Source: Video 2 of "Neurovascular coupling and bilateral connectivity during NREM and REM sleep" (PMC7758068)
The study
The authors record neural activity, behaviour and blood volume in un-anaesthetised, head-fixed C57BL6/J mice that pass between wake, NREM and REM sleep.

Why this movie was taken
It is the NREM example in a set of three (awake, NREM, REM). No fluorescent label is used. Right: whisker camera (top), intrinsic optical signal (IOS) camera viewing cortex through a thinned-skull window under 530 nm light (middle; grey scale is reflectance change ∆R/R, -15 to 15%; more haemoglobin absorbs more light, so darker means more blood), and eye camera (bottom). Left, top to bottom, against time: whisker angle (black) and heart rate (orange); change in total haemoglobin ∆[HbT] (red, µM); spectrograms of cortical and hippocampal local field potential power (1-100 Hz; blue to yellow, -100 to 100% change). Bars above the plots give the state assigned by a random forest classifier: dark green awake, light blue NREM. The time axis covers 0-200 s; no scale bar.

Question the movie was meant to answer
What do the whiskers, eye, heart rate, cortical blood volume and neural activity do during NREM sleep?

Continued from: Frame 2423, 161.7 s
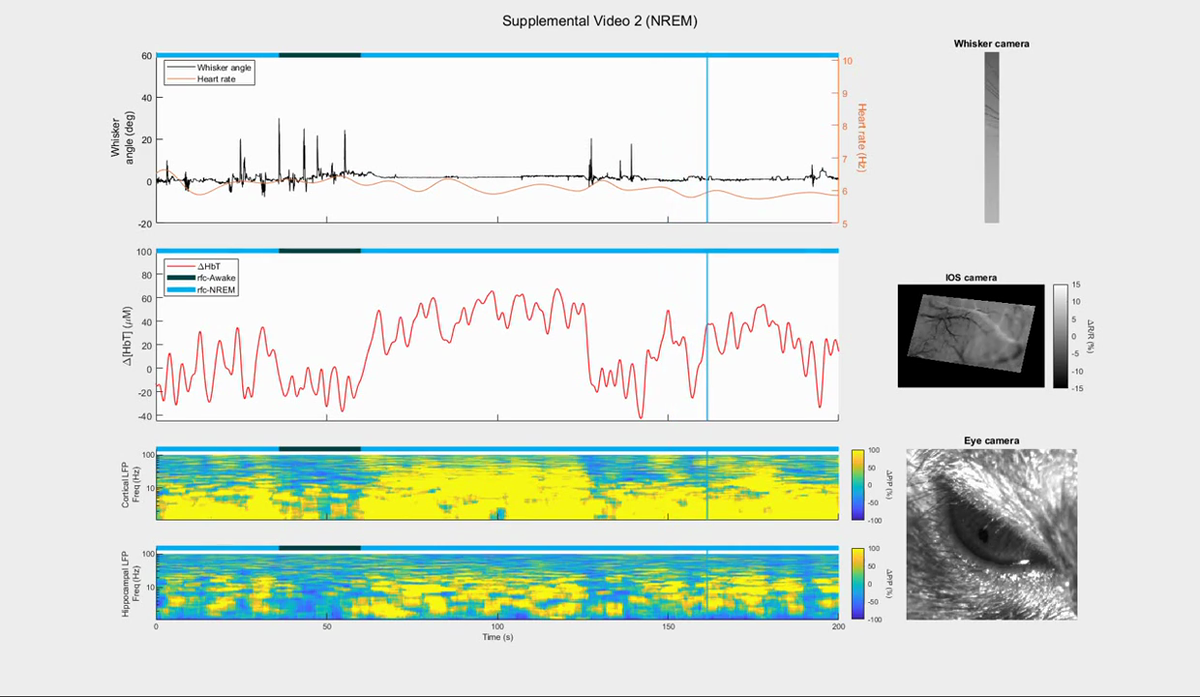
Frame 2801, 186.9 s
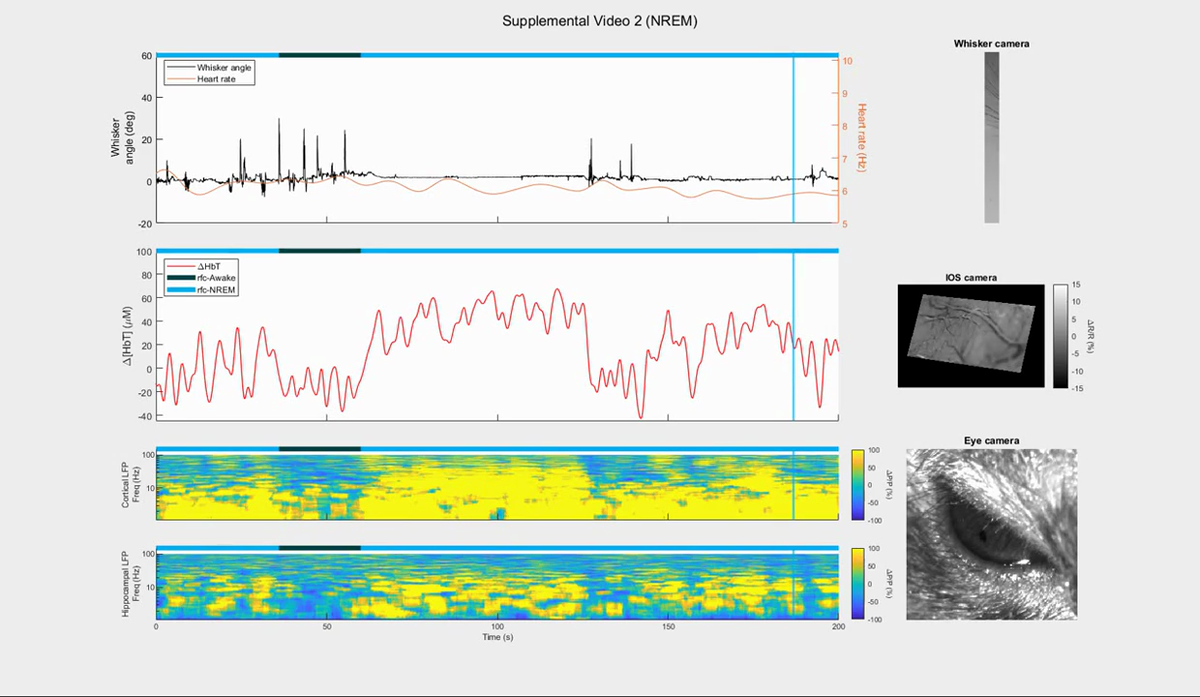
The cortex climbs back toward a dilated NREM state, then begins to lose it in steps, the deepest with a faint arousal. Total haemoglobin cycles between troughs of about 13-19 µM (near 166 and 170 s) and peaks of about 40-50 µM, then reaches about 55 µM by 178 s, when the fine arterial branches are darkest. It steps down to about 16 µM at 184 s, rebounds to nearly 40 µM at 185 s, and is about 20 µM at 186.9 s, with the branches faded.

During the rise the whiskers stay still and the pupil shrinks to less than half its 161.7 s area, so low arousal tone probably permits the dilation. At about 180.5 s the pupil doubles in area for 2-3 s, alongside a very small whisker shift, and the drop to 16 µM follows; the rebound comes as the pupil narrows again. A weak noradrenergic pulse could explain this step. Cortical power also broadens to higher frequencies around 175-180 s, then weakens there as blood volume falls, so fading neural dilatory drive may contribute alongside vasomotion. Heart rate is slowest, near 5.8 Hz, during the build-up.

The broad vessel loses its brightness gradually, shows dark margins by about 174-178 s and keeps them while the fine branches fade. This again fits a slowly responding vein.

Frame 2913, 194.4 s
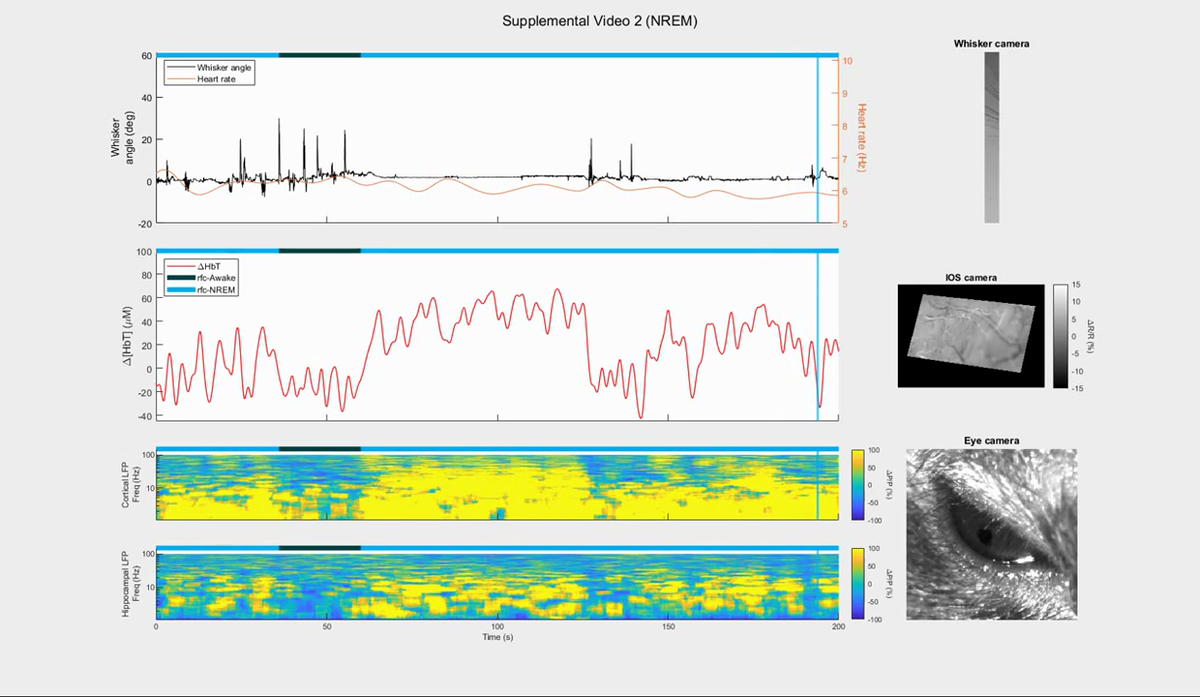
The sleeping cortex goes through another micro-arousal, its arteries constricting in two pulses, the second much deeper. Total haemoglobin first recovers to about 25 µM near 188 s and drops just below zero by 190.3 s, as the fine branches fade or brighten. It rebounds to about 22 µM at 192 s, then plunges to about -30 µM by 194.4 s, when the tissue pales and many branches turn bright.

The pupil is smallest at 188.3 s and widens in two matching pulses. It nearly triples in area by 190.3 s, eases as the vessels rebound, then widens again to more than four times its starting area near 193 s, and is already narrowing at 194.4 s. Each widening starts about when, or just before, blood volume begins to fall, and arousal was rising before the small whisker jerk near 192.5 s, so a shared signal such as noradrenaline, though unmeasured, fits better than movement. The lids also close part-way at about 192.5 s. Low-frequency cortical power stays raised, but middle and higher frequencies are well below their level at 178 s and hippocampal power dips around 190 s, so weaker neural drive could contribute. Heart rate stays near 5.9 Hz. The classifier still reads NREM.

The broad vessel keeps its dark margins beside bright branches, again supporting a slowly emptying vein.

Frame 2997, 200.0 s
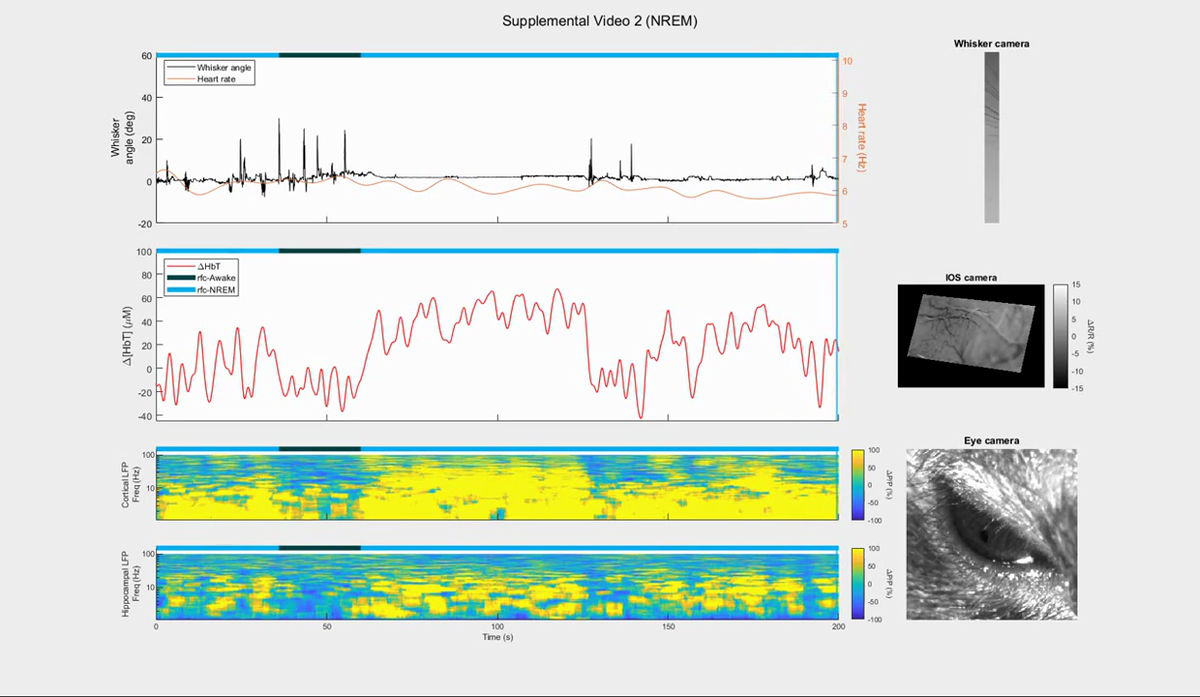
The sleeping cortex refills within about 2 s, then cycles around a moderate blood volume, probably because the micro-arousal's constricting drive is brief and NREM neural activity continues. Total haemoglobin bottoms at about 194.5 s, climbs to about 25 µM by 196.5 s, then swings between roughly 12 and 25 µM. The tissue beneath the fine branches starts to darken by 195 s, slightly ahead of the tissue beyond the broad vessel, and the fine arterial branches are dark by 197 s and stay dark.

The pupil shrinks steadily through the refilling, to about a third of its arousal area, which fits waning noradrenergic tone. The lids have stayed partly lowered since the arousal, which also fits renewed sleep. A small, slow whisker movement near 195-196 s coincides with the start of refilling, so functional hyperaemia may help, but it is too close in time to be a clear trigger. Low-frequency cortical power stays raised and faster activity recovers a little, while heart rate stays just under 6 Hz, so faster beating did not cause the filling.

The broad vessel largely loses its dark margins while the branches refill, a delay that again favours a vein.

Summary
Neurons, arousal signals and intrinsic vasomotion probably act together on arteriolar smooth muscle, which sets how much blood the cortex holds. In early NREM (0-36 s) the pupil is moderate and fluctuating, and total haemoglobin swings between about -30 and +35 µM every 4-7 s, with a probable micro-arousal near 23-26 s. During the scored waking bout (about 36-60 s) the pupil is wide, cortical power falls and haemoglobin stays mostly between 0 and -35 µM. As sleep returns, cortical power strengthens, the pupil shrinks and the arteries dilate, lifting haemoglobin to nearly 50 µM by 65 s and to a cycling plateau with 55-68 µM peaks at 98-125 s. A strong arousal at 125-127 s widens the pupil and empties the vessels to around zero. Volume stays low, reaching about -40 µM at 142 s, then recovers to about 50 µM at 150 s and 55 µM at 178 s. Briefer arousals near 155-157 and 189-194 s empty the vessels again, and the last refills within about 2 s.

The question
In sustained NREM (about 78-125 s) the whiskers are nearly still, the pupil is a pinpoint although the lids are open, and the heart beats slowly, at about 5.9-6.3 Hz. Cortical power is strongly raised up to the highest frequencies, hippocampal power only in patches. Blood volume is high, about 50 µM on average against -15 µM in the waking bout, and it oscillates, as pial arteries do in other NREM-sleeping mice (PMC9941497). The movie describes these features clearly for one mouse, but answers only partly: NREM-scored periods also include arousals with low volume, and the causes of dilation are not tested. Heart rate barely changes in the brief waking bout here, whereas the study's awake movie shows 6-10 Hz with strong whisking and blood volume rising during it, so this quiet waking does not represent all wakefulness.

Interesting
1. The pupil is the best outward guide to cortical blood volume: a narrow pupil goes with a full cortex across the movie (correlation of log pupil area with haemoglobin about -0.86). In lighter NREM each widening is followed by emptying about 1 s later, usually before any whisker jerk (25, 36 and 127 s). In waking, filling peaks with the pupil and emptying follows. A noradrenergic pulse could drive both, with brief movement-related hyperaemia added in waking. The order is fairly sure, the cause a guess. Test: image a noradrenaline sensor with vessel diameter, and silence the locus coeruleus.

2. In the deepest NREM (64-124 s) swings of 20-35 µM continue with no matching pupil change, so vasomotion or neural fluctuation, rather than arousal, probably makes them. At the arousals near 127 and 156 s, and more gradually toward 194 s, cortical power at higher frequencies falls although low frequencies mostly persist, so lost neural drive cannot be separated from constriction. Volume also stays low with a wide pupil at 127-138 s although scored NREM, so it follows arousal better than the state label. Moderately sure. Test: add muscle activity, score finer time bins and block adrenergic receptors.

3. The broad vessel lags the fine arteries by 5-10 s or more. Both its margins brighten gradually through waking, darken together from about 75 s, and fade only by 134-136 s after the arteries empty at 127 s. Paired margins argue against image displacement, so it is probably a slowly widening vein beside an artery. Fairly sure of the lag, moderately of the identity. Test: two-photon imaging of diameter and flow direction.

